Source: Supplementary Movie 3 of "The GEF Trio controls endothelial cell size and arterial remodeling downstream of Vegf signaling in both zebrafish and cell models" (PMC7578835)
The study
The authors alter Vegf signalling in zebrafish embryos, for example by overexpressing ligands of the Vegf decoy receptor Flt1, and examine the arterial intersegmental vessels (aISVs) of the trunk: their diameter, their endothelial cells and whether they carry blood.

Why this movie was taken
It is part of the check on vessel function in living plgfmusc embryos, which overexpress the Flt1 ligand Plgf in somite muscle. It shows an aISV of a plgfmusc;Tg(kdrl:hsa.HRAS-mcherry) embryo at 2 days post fertilization. Single panel: transmitted light (grey) shows the red blood cells; red (mCherry) marks endothelial cell membranes. Dorsal is up. The methods describe confocal imaging of a single sagittal plane in the middle of the aISV at six images per second; no clock is printed, and whether the file keeps every image is not stated. 22 frames. Scale bar 10 µm.

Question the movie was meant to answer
Is this vessel perfused, and how do red blood cells pass through its lumen?

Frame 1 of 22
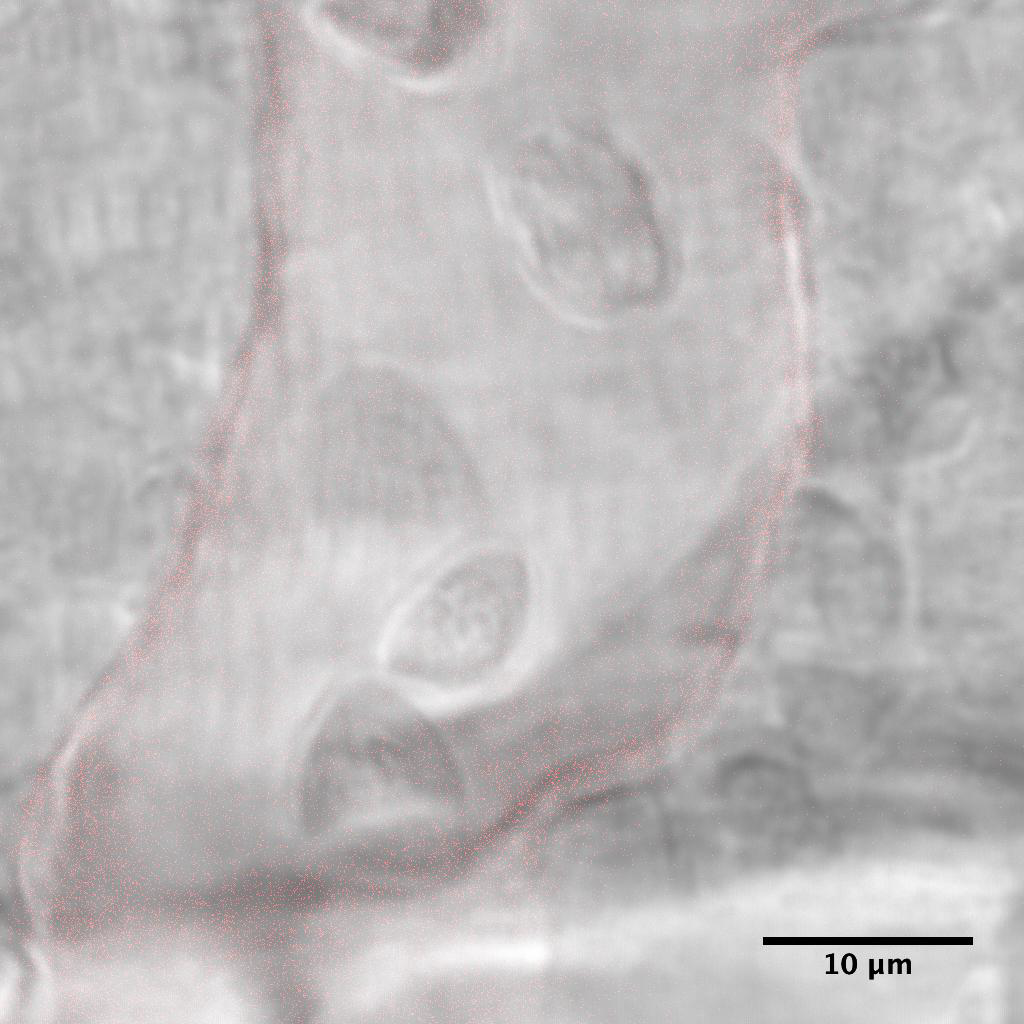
An arterial intersegmental vessel is a tube of endothelial cells that carries blood dorsally from the dorsal aorta, between the somites, to the dorsal longitudinal vessel. In wild-type embryos at this age, these vessels are typically narrow enough that nucleated red blood cells pass in single file, close to the wall. Here the somite muscle overexpresses Plgf, which occupies the decoy receptor Flt1 and should leave more Vegfa free to signal through Kdrl on the endothelium. The movie tests whether the resulting vessel still conducts blood, and how.

The endothelium, marked by membrane mCherry, encloses an open lumen about 25 µm across in its dorsal half, much wider than expected for an aISV and roughly three red cell widths. Parts of at least five red cells, each about 7–9 µm, lie within it. They are staggered across the lumen, some well clear of the wall, so neither a squeeze nor single file is imposed on them here. The cells are oval to angular, and two seem cut off along a flat edge, possibly because they moved while the plane was being scanned. The vessel therefore has a lumen that admits blood cells, but a single frame cannot show whether they are flowing, in which direction, or merely pooled.

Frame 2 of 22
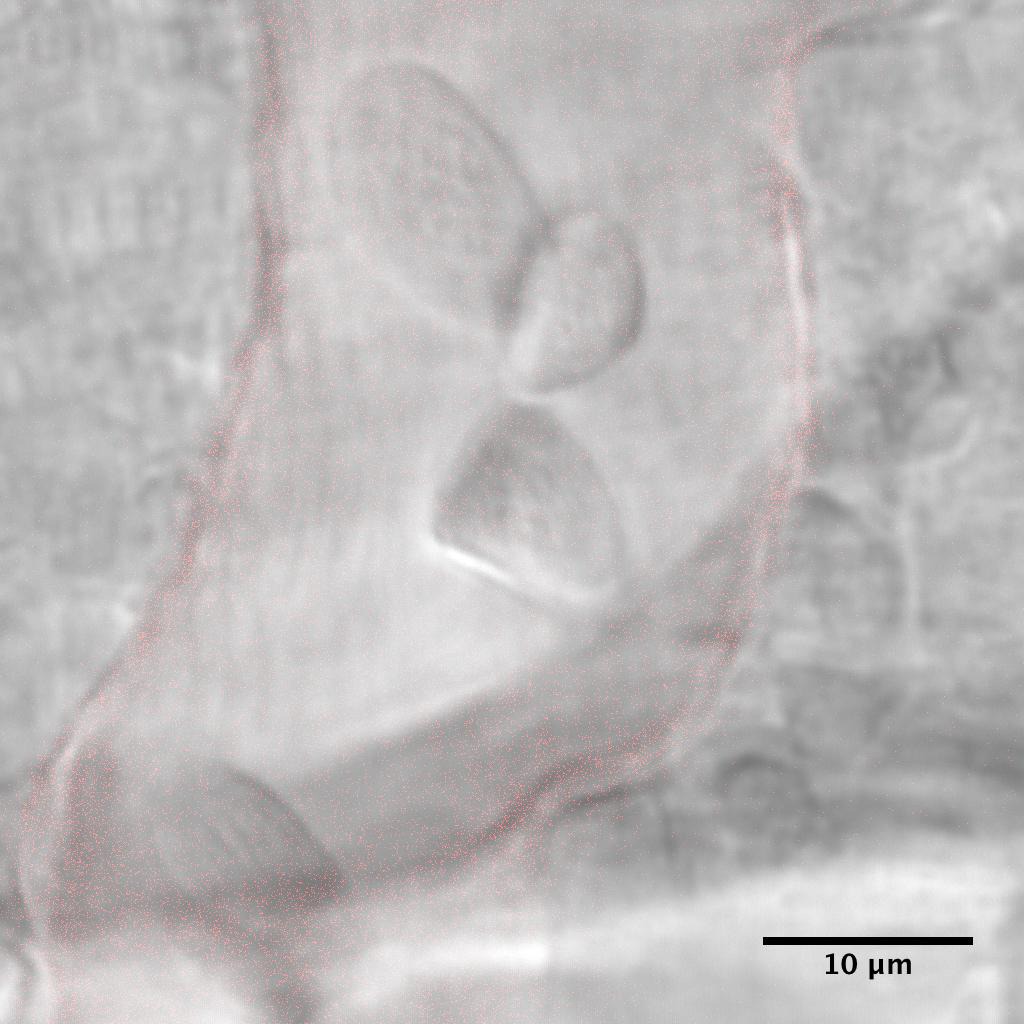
The vessel is perfused, or at least its blood is moving. Every red cell has changed position between two successive frames, while the mCherry-marked endothelial walls have stayed in place, so moving plasma is carrying the cells rather than the whole vessel shifting. Pooled or adherent cells would have kept their arrangement. Instead, the pair near the ventral bend is gone, a different cell lies deeper in that bend, and three cells now sit close together in mid-lumen, well away from the walls.

The pressure driving this probably comes from the heartbeat through the dorsal aorta. Direction and speed remain open: the cells look alike and may travel more than their own spacing between frames, so I cannot match them reliably. One now looks about 13 µm long and another has a sharp flat edge; motion during scanning or tumbling could produce either shape, so neither shows squeezing by the wall.

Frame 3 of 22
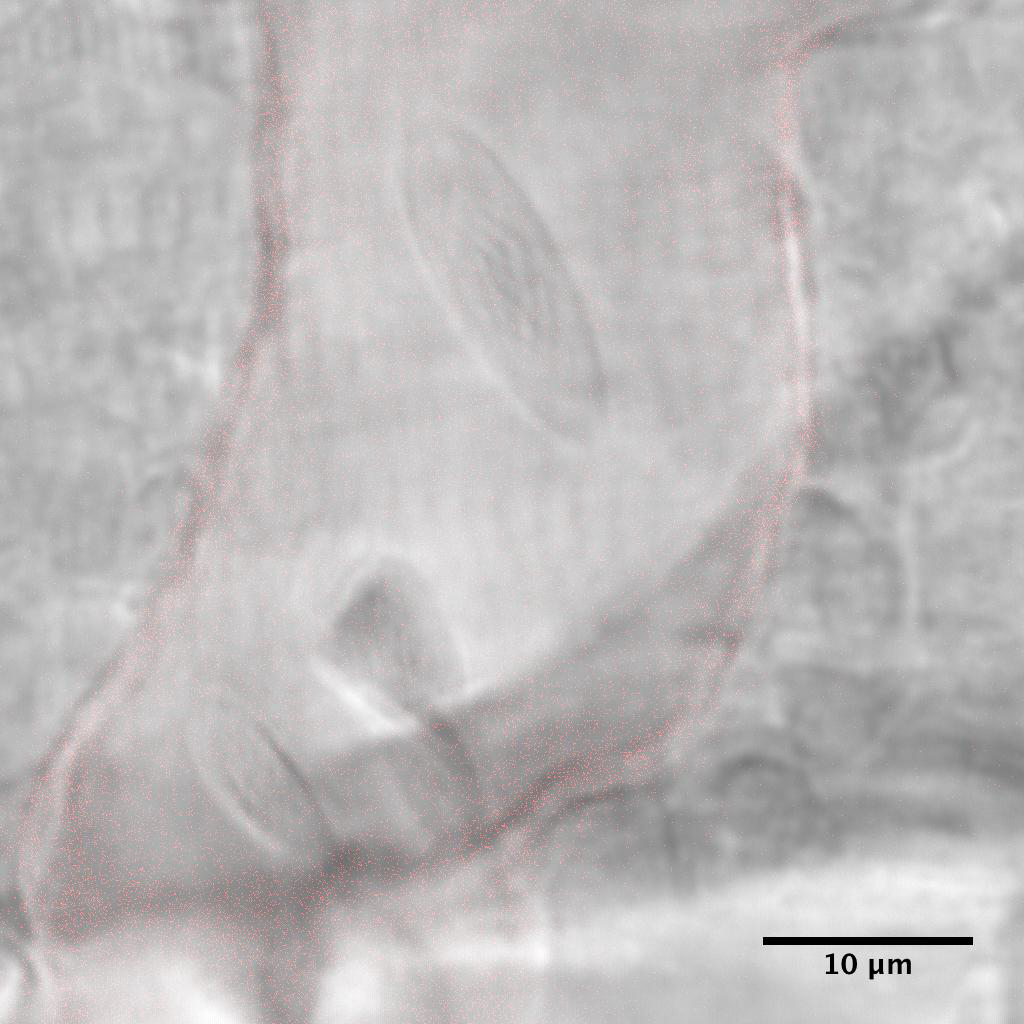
Blood keeps moving through the vessel, with new red cell positions in every part of the lumen while the endothelial walls stay fixed. Where two cells touched in the dorsal half, a single slender one now lies obliquely in mid-lumen. At least two, probably three, cells are grouped at the ventral bend, two of them nearly side by side. The lumen is therefore wide enough for cells to travel abreast, and the spacing between them is uneven.

The slender cell is about 18 µm long and 5 µm wide, yet has open plasma on both sides, so the wall is not squeezing it. It is probably a flattened, nucleated red cell seen nearly edge-on and stretched by moving during the scan. A flat-edged cell resembling the one in mid-lumen before now sits about 6 µm further ventral and as far to one side. It could be the same cell moving backward, or another cell arriving from the aorta, so flow direction remains unresolved.

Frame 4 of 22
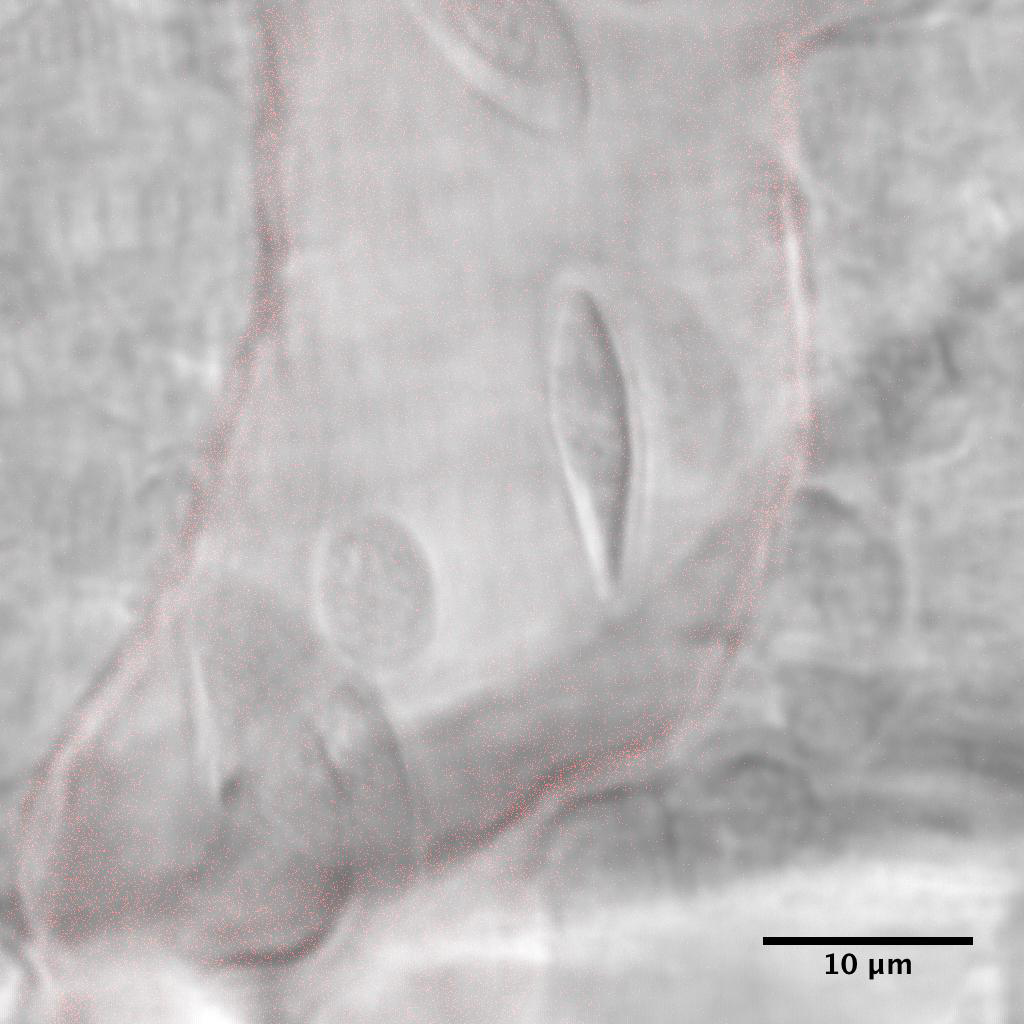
Blood is probably being carried dorsally here, the direction expected of an aISV fed by the aorta. A cell at the dorsal edge keeps the oblique tilt and central ripples, probably its nucleus, of the earlier slender cell, but lies about 12 µm further dorsal. A similar dorsal step could link the ventral-bend and mid-lumen cells to the two now ahead of them. If those matches hold and every image was kept, the speed is roughly 70 µm/s; cells skipping further between images would still fit.

The red cells take different orientations: one shows a rounded face about 5 by 7 µm, while its neighbour is a spindle about 15 µm long and 3.5 µm wide, with plasma around it. It is probably a flattened cell seen edge-on, lengthened by motion during the scan. A blurred cell beside it, probably out of plane, suggests the lumen is also deep. Several overlapping cells still crowd the ventral bend, likely a fresh group arriving from below.

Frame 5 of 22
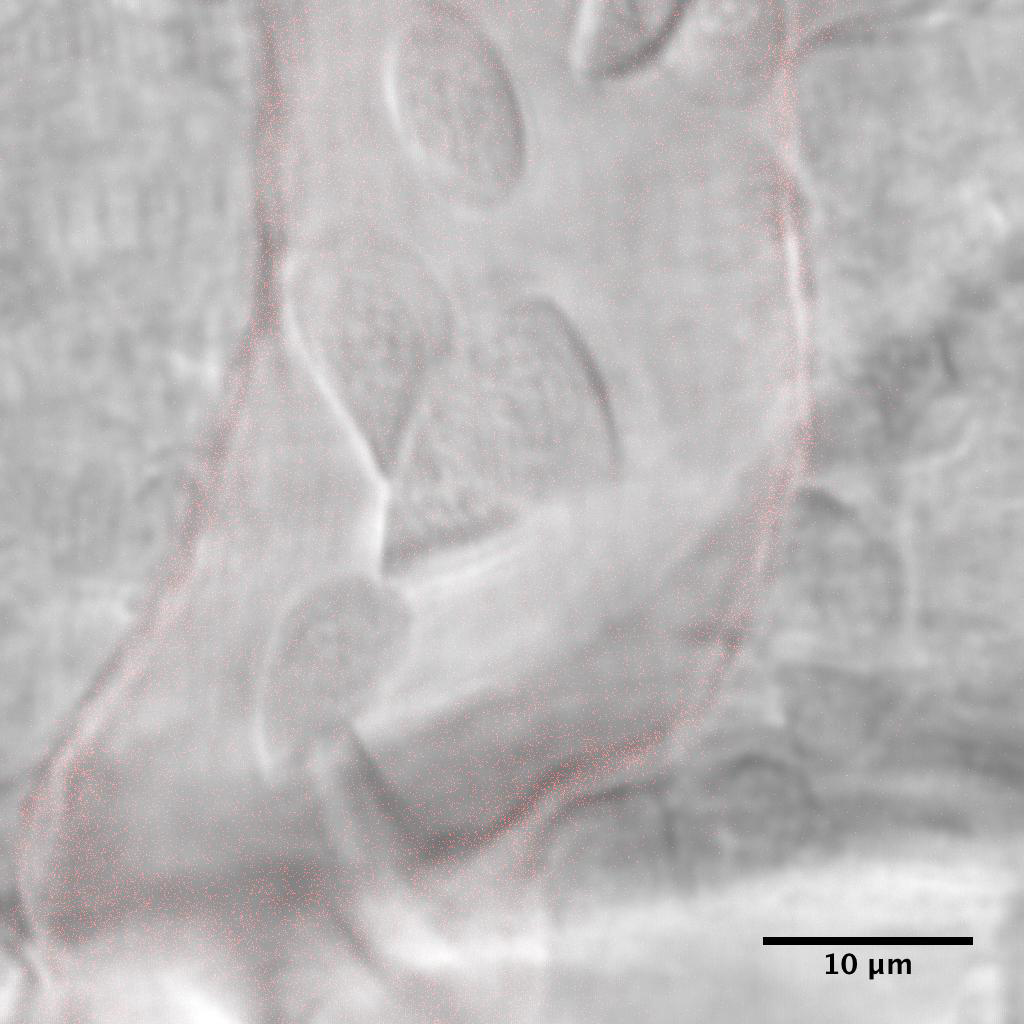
The group of red cells crowding the ventral bend has probably been carried up into the vessel, which strengthens the case for dorsal flow. The left side of the bend is now clear, while two overlapping cells fill mid-lumen, with an oval cell and two partly exited ones ahead of them. The exiting two lie side by side, one sharp and one faint, as the spindle and its blurred neighbour did. If they are that pair, and the oval is the former rounded cell, each rose roughly 20 µm, further than the 12 µm estimated before. Such uneven steps would fit pulsatile flow: hearts at this age typically beat two to three times per second, so six images per second catch only a few phases of each beat. The matches remain tentative.

The overlapping pair have pointed ventral ends and straight edges. The outer cell comes within about 1 µm of one endothelial wall, but about 9 µm of plasma remains on the other side. Mutual contact, tilting or motion during the scan could therefore explain these shapes better than compression by the endothelium, whose walls have not moved. Another cell and a slender profile trail at the bend, so supply from below probably continues.

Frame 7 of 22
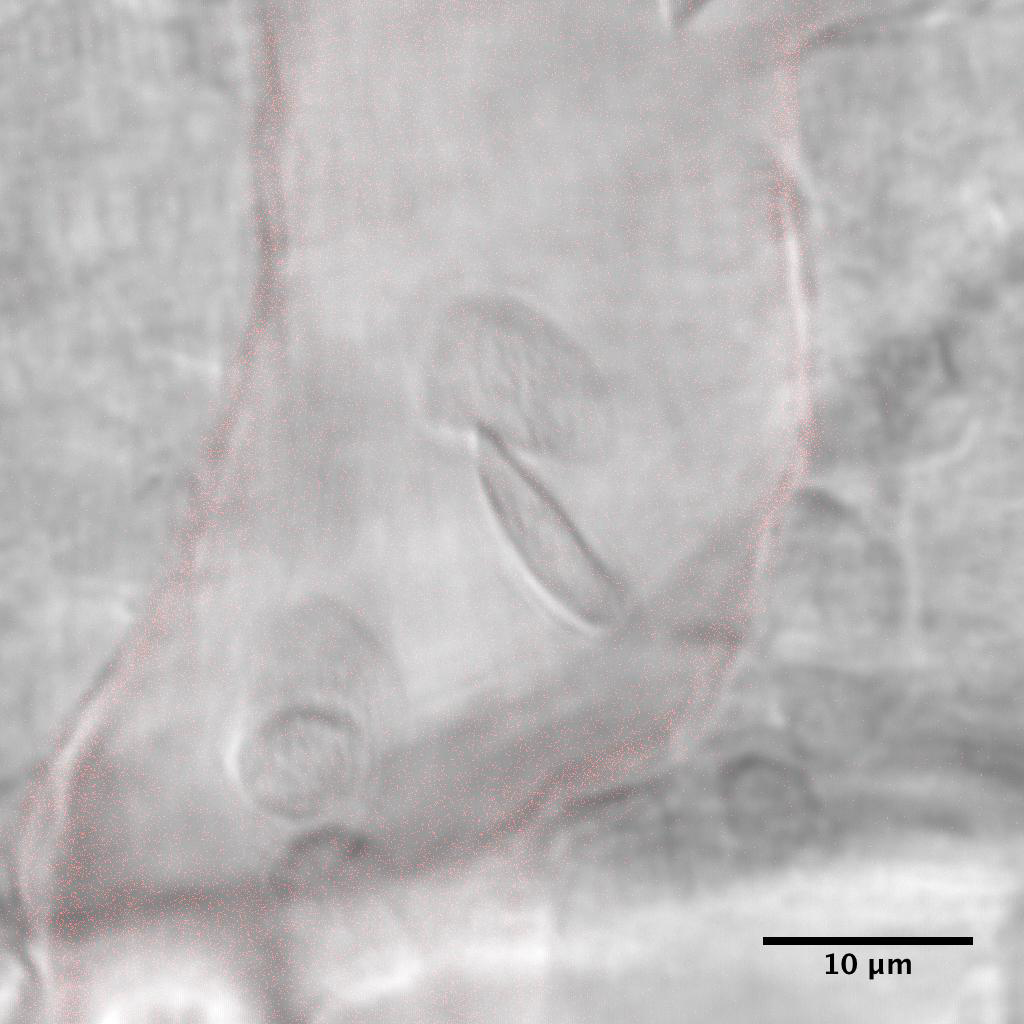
Dorsal flow is now much better supported, because a recognisable group of red cells moved up together. The overlapping pair in mid-lumen reached the dorsal edge in one image step, keeping its arrangement and slanting side, while the cell behind it rose from the bend into the dorsal half. Both advanced about 14-17 µm, roughly 90 µm/s if every image was kept. That lies between the earlier estimates, so speed may vary with the heartbeat, though these few steps cannot show a pulse.

One image later the pair has left and the bend, where only the tip of one slender trailing cell had remained, holds at least two or three cells. Blood thus probably enters from the aortic side in clusters separated by plasma, without jamming.

In mid-lumen, a tilted profile about 11 by 3 µm beside a broad cell fits a flattened red cell seen edge-on. Both have ample plasma around them and the endothelial walls are unchanged, so nothing here forces them to deform or queue.

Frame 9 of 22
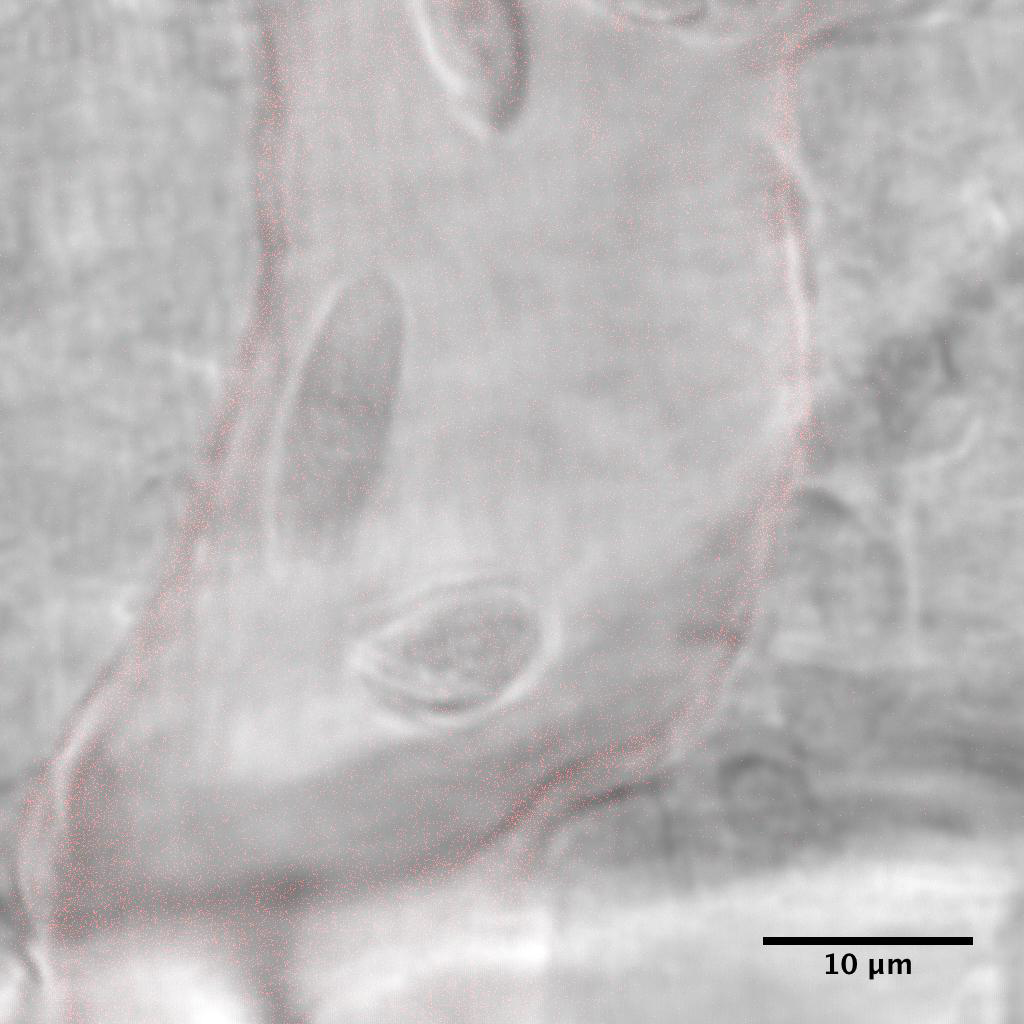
Blood is still flowing dorsally, and the cluster that had gathered at the ventral bend has now been swept up the vessel. Two red cells first travelled abreast in mid-lumen, touching, with a third slightly ahead; one image later, two cells are leaving at the dorsal edge. If these are the same pair, they moved about 21-23 µm in one step, while a slender cell rising from the bend moved about 14 µm, or roughly 85-135 µm/s if every image was kept. The slower cell ended near the endothelial wall, where plasma drag would be stronger, but pulsation or mismatched cells could also explain the difference.

That cell is about 13 by 5 µm and lies nearly parallel to the wall, with plasma on its other side, so shear or an edge-on view explains its shape better than squeezing. A single pointed oval cell follows, and the bend behind it is clear. Supply thus remains uneven, and the walls are unchanged.

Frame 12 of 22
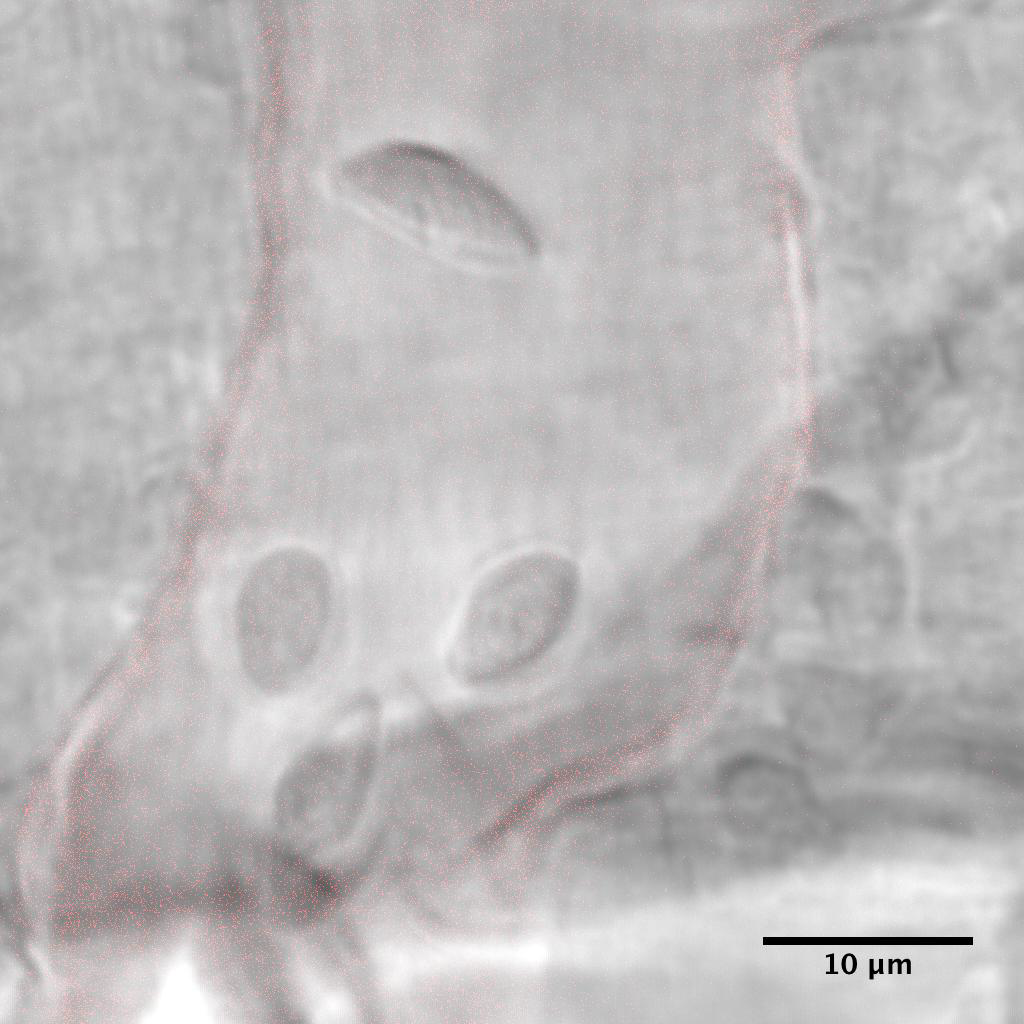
The vessel is still carrying red cells dorsally, now in bursts that are probably driven by the heartbeat. The slender cell near the wall and the oval cell behind it first rose by nearly the same distance, about 14-15 µm, or roughly 90 µm/s if every image was kept. That pair shows no slowing at the wall, which weakens my earlier appeal to wall drag.

One image later, two overlapping pairs filled the mid- and dorsal lumen, although only one cell had been at the bend. At least some cells must have jumped much further in that step, been skipped between images, or entered the plane from its depth. Those cells looked 12-15 µm long; now two cells side by side above the bend are compact ovals of about 7 by 5 µm. Less motion stretching could mean slower flow, as expected between heartbeats, but cell tilt could also explain it.

More cells overlap at the bend, so supply continues. The endothelial walls are unchanged.

